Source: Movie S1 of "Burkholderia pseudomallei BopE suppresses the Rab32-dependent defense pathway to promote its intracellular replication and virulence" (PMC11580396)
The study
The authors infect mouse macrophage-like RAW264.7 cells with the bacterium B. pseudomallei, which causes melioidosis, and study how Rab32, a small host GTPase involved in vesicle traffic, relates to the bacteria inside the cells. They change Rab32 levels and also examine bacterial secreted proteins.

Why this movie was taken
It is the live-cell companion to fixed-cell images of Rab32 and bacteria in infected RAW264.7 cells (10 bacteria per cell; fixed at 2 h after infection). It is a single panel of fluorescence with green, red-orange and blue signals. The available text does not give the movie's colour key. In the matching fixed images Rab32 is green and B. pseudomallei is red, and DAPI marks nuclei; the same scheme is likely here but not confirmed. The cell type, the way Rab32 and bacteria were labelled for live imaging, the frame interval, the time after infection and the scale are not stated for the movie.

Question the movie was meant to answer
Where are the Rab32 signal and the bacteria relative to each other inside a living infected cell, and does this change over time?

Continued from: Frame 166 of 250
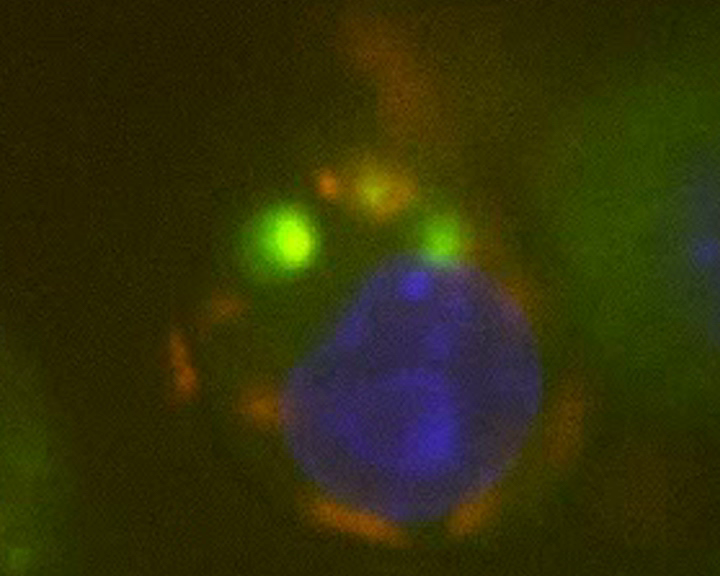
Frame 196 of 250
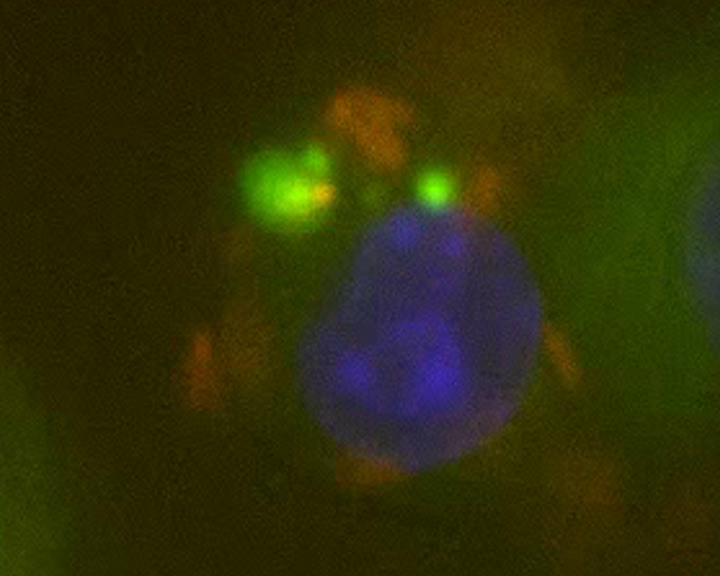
The possible third Rab32 association does not last. The bacterium between the two coated bodies loses its mixed signal within two views and looks Rab32-poor again, so the overlap I raised as docking was more likely a vesicle passing above or below it.

The Rab32 membranes themselves stay mobile. A faint small vesicle reappears between the original compartment and a small bacterium, then a Rab32 body sits against the compartment's rim while fainter specks remain nearby. This suits vesicles trafficking around the compartment, but neither docking nor fusion is shown. A bright bacterial spot now marks the compartment's nuclear side: either its core coming into focus off-centre, or the small bacterium overlapping it.

The second coated body sharpens from a blur into a compact, Rab32-rich sphere with no more bacterial signal than a bare Rab32 vesicle, although uncoated bacteria close by remain bright in the same views. Defocus no longer explains the missing core, and a rod seen end-on should still show signal. The body may be a vacuole its bacterium has left, one in which the bacterium was broken down, or a different vesicle, since continuity through the blur is inferred. Both bodies and the nucleus finally shift together, while the nucleus's altered outline and chromocentres suggest tilting or a new focal depth.

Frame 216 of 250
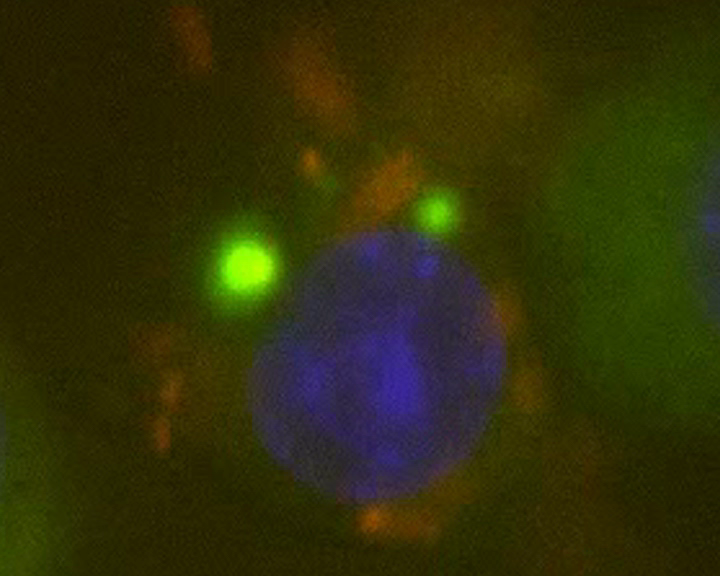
The small Rab32 vesicle and the small bacterium prove to be separate travellers near the original compartment. They first overlap just off its rim, giving mixed signal, but then the bacterium stands apart without an obvious coat while a sharp Rab32 body sits against the compartment. The bright bacterial spot I noted on the rim was therefore probably this neighbour passing by, not the compartment's core.

The compartment then slides along the nuclear edge by about a quarter of a nuclear diameter between two successive views while the nucleus shifts much less, as local cytoskeletal transport would produce. It becomes one compact, bright, Rab32-rich sphere with some mixed signal at its centre, and the small Rab32 body is no longer distinct. Fusion is possible, but so is stacking in depth with a focus change.

The second Rab32 body stays compact and shows no bacterial signal beyond that of a bare Rab32 vesicle even when sharp, beside a Rab32-poor rod that is plainly visible. It is therefore most likely an empty Rab32 vesicle at this stage. Whether the neighbouring rod is the bacterium it once held cannot be told from these views.

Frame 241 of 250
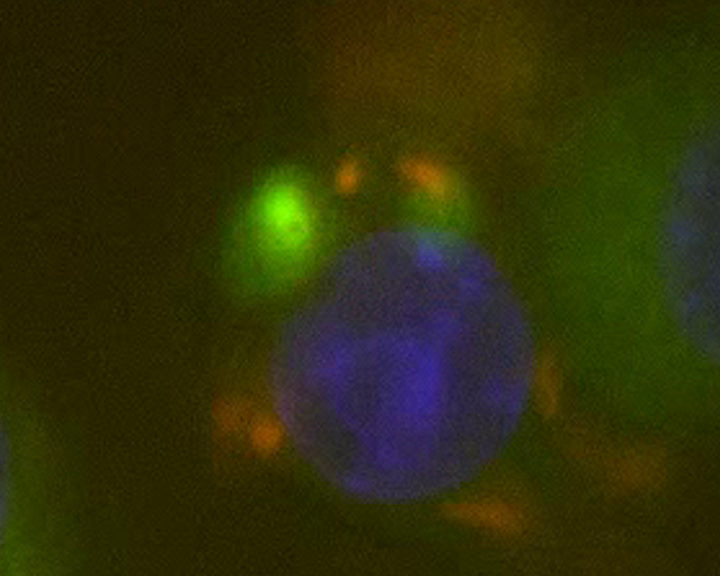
The Rab32 membranes around the original compartment prove to be a cluster of distinct bodies, so the compact sphere I raised as possible fusion was more likely stacking in depth. The cluster first spreads to one side and then, in sharp focus, resolves into a round body with mixed Rab32 and bacterial signal, a small Rab32 vesicle beside it and a blurrier Rab32 lobe. Some cargo therefore persists, but its core is dimmer than in comparably sharp views from the first half of the movie, by at least a quarter in raw signal, although sharp uncoated bacteria remain bright. Degradation, quenching in an acidic lumen, departure of one bacterium or tilting could each explain this. The final blur hides the parts again. A small bacterium touches the round body and then separates without visibly gaining Rab32.

The cluster moves little relative to the nucleus at first, then slides along its edge, farther than the nucleus itself shifts, suggesting intermittent transport, perhaps by cytoskeletal motors.

The second Rab32 body blurs and overlaps the nuclear margin while the neighbouring rod sharpens and crosses its haze. Their different focus suggests different depths, so this overlap is not evidence of a new coat. Dimming through defocus likewise does not show Rab32 loss.

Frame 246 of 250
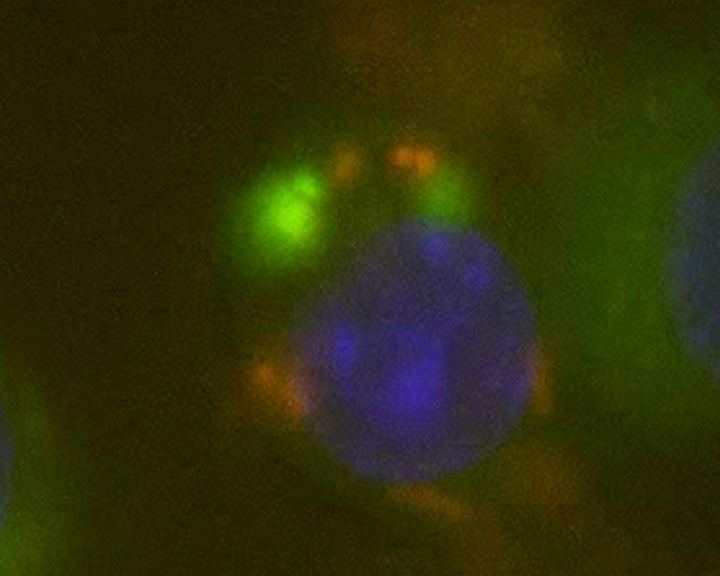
The Rab32 membranes beside the original compartment stay separate from it to the end of this interval. A small Rab32 vesicle now protrudes from the main body on the side facing the small bacterium, where the parts were merged by blur before. The main body's centre carries little more bacterial signal than bare Rab32 membrane does, so this blurred view cannot show whether its cargo persists. The vesicle may have swung round or come into focus, and neither budding nor fusion is shown.

The second Rab32 body now lies between the nucleus and the neighbouring rod, which has shifted off its haze and shows no clear Rab32. This supports my reading of that overlap as stacking. The rod's two bright segments could be two bacteria or one dividing, but division was not seen.

The nucleus and compartment shift only slightly, by similar amounts and without the chromocentres turning, so the host cell is almost still here. Bacteria beside and below the nucleus reposition farther than it moves, consistent with local cytoplasmic flow or their own motility.

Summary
Macrophages enclose bacteria in membrane compartments. In earlier fixed-cell work, Rab32 coated *B. pseudomallei* phagosomes in RAW264.7 cells, promoted their fusion with lysosomes, and limited bacterial escape into the cytosol (PMC6594657). Assuming the fixed-image labels apply, one Rab32-rich compartment beside the nucleus holds bacterial signal from frame 1 and keeps it whenever focus allows, though its core is dimmer in sharp views after about 161 than before 116. A Rab32 lobe and small vesicles repeatedly touch, separate from or overlap it, without demonstrated budding or fusion. A second rod, nearly free of Rab32 at frame 31, gains a Rab32 outline by 41 that strengthens through 71, while a touching bacterium gains none. The coated rod moves around the nucleus until about 141. A compact Rab32 body, probably its continuation, shows no bacterial signal beyond that of a bare Rab32 vesicle from about 166, even when sharp at 191-216. Most other bacteria stay Rab32-poor while rearranging. The compartment sometimes moves with the nucleus and sometimes independently, suggesting both whole-cell movement and local transport. The 250 frames contain only 40 distinct images, each repeated, so identities between views are inferred, and elapsed times are unknown.

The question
The movie answers this in part, and the relation does change. Rab32 surrounds or lies against bacterial signal in one compartment through most of the movie (frames 1, 46, 116 and 161). On a second bacterium its arrival appears to be caught: about fivefold more Rab32 on the rod at 41 than at 31, and more than double that again by 71. That body later keeps Rab32 but loses bacterial signal (156-191). Neighbouring bacteria mostly lack Rab32, so association is selective. Mixed signal over a third bacterium near frames 166-171 does not last. Recruitment to the main compartment was not captured, and its cargo is uncertain in the final blur. Defocus, a single plane, saturated Rab32 signal and the unconfirmed colour key prevent proof of true enclosure, fusion, escape or killing.

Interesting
1. Rab32 builds up on one bacterium but not on one touching it (frames 31-71). The coated rod may sit in a maturing vacuole while its neighbour is cytosolic or in a different vacuole. I am fairly confident of the gain and the difference, not the cause. Galectin-3, LAMP1 and selective-permeabilization staining, plus a type III secretion mutant, could test this.

2. The second coated body loses its bacterial signal while keeping Rab32 (frames 156-216). The bacterium may have escaped or been degraded, or a Rab32 vesicle may have replaced it in view. Confidence is good that the late body lacks bacterial signal, low that it is the same vacuole. Volumetric tracking with a vacuole-rupture reporter and a bacterial viability reporter, followed by correlative electron microscopy, would test it.

3. The main compartment's bacterial core dims between about frames 116 and 161 and stays dimmer, although sharp uncoated bacteria remain bright, while small Rab32 vesicles move around it. Delivery of lysosomal content followed by degradation or acid quenching is one guess; tilting or departure of one bacterium are others. Confidence in the dimming is moderate because the Rab32 signal saturates. A pH-insensitive bacterial label with a lysosomal cargo marker, imaged in three dimensions, could separate these.

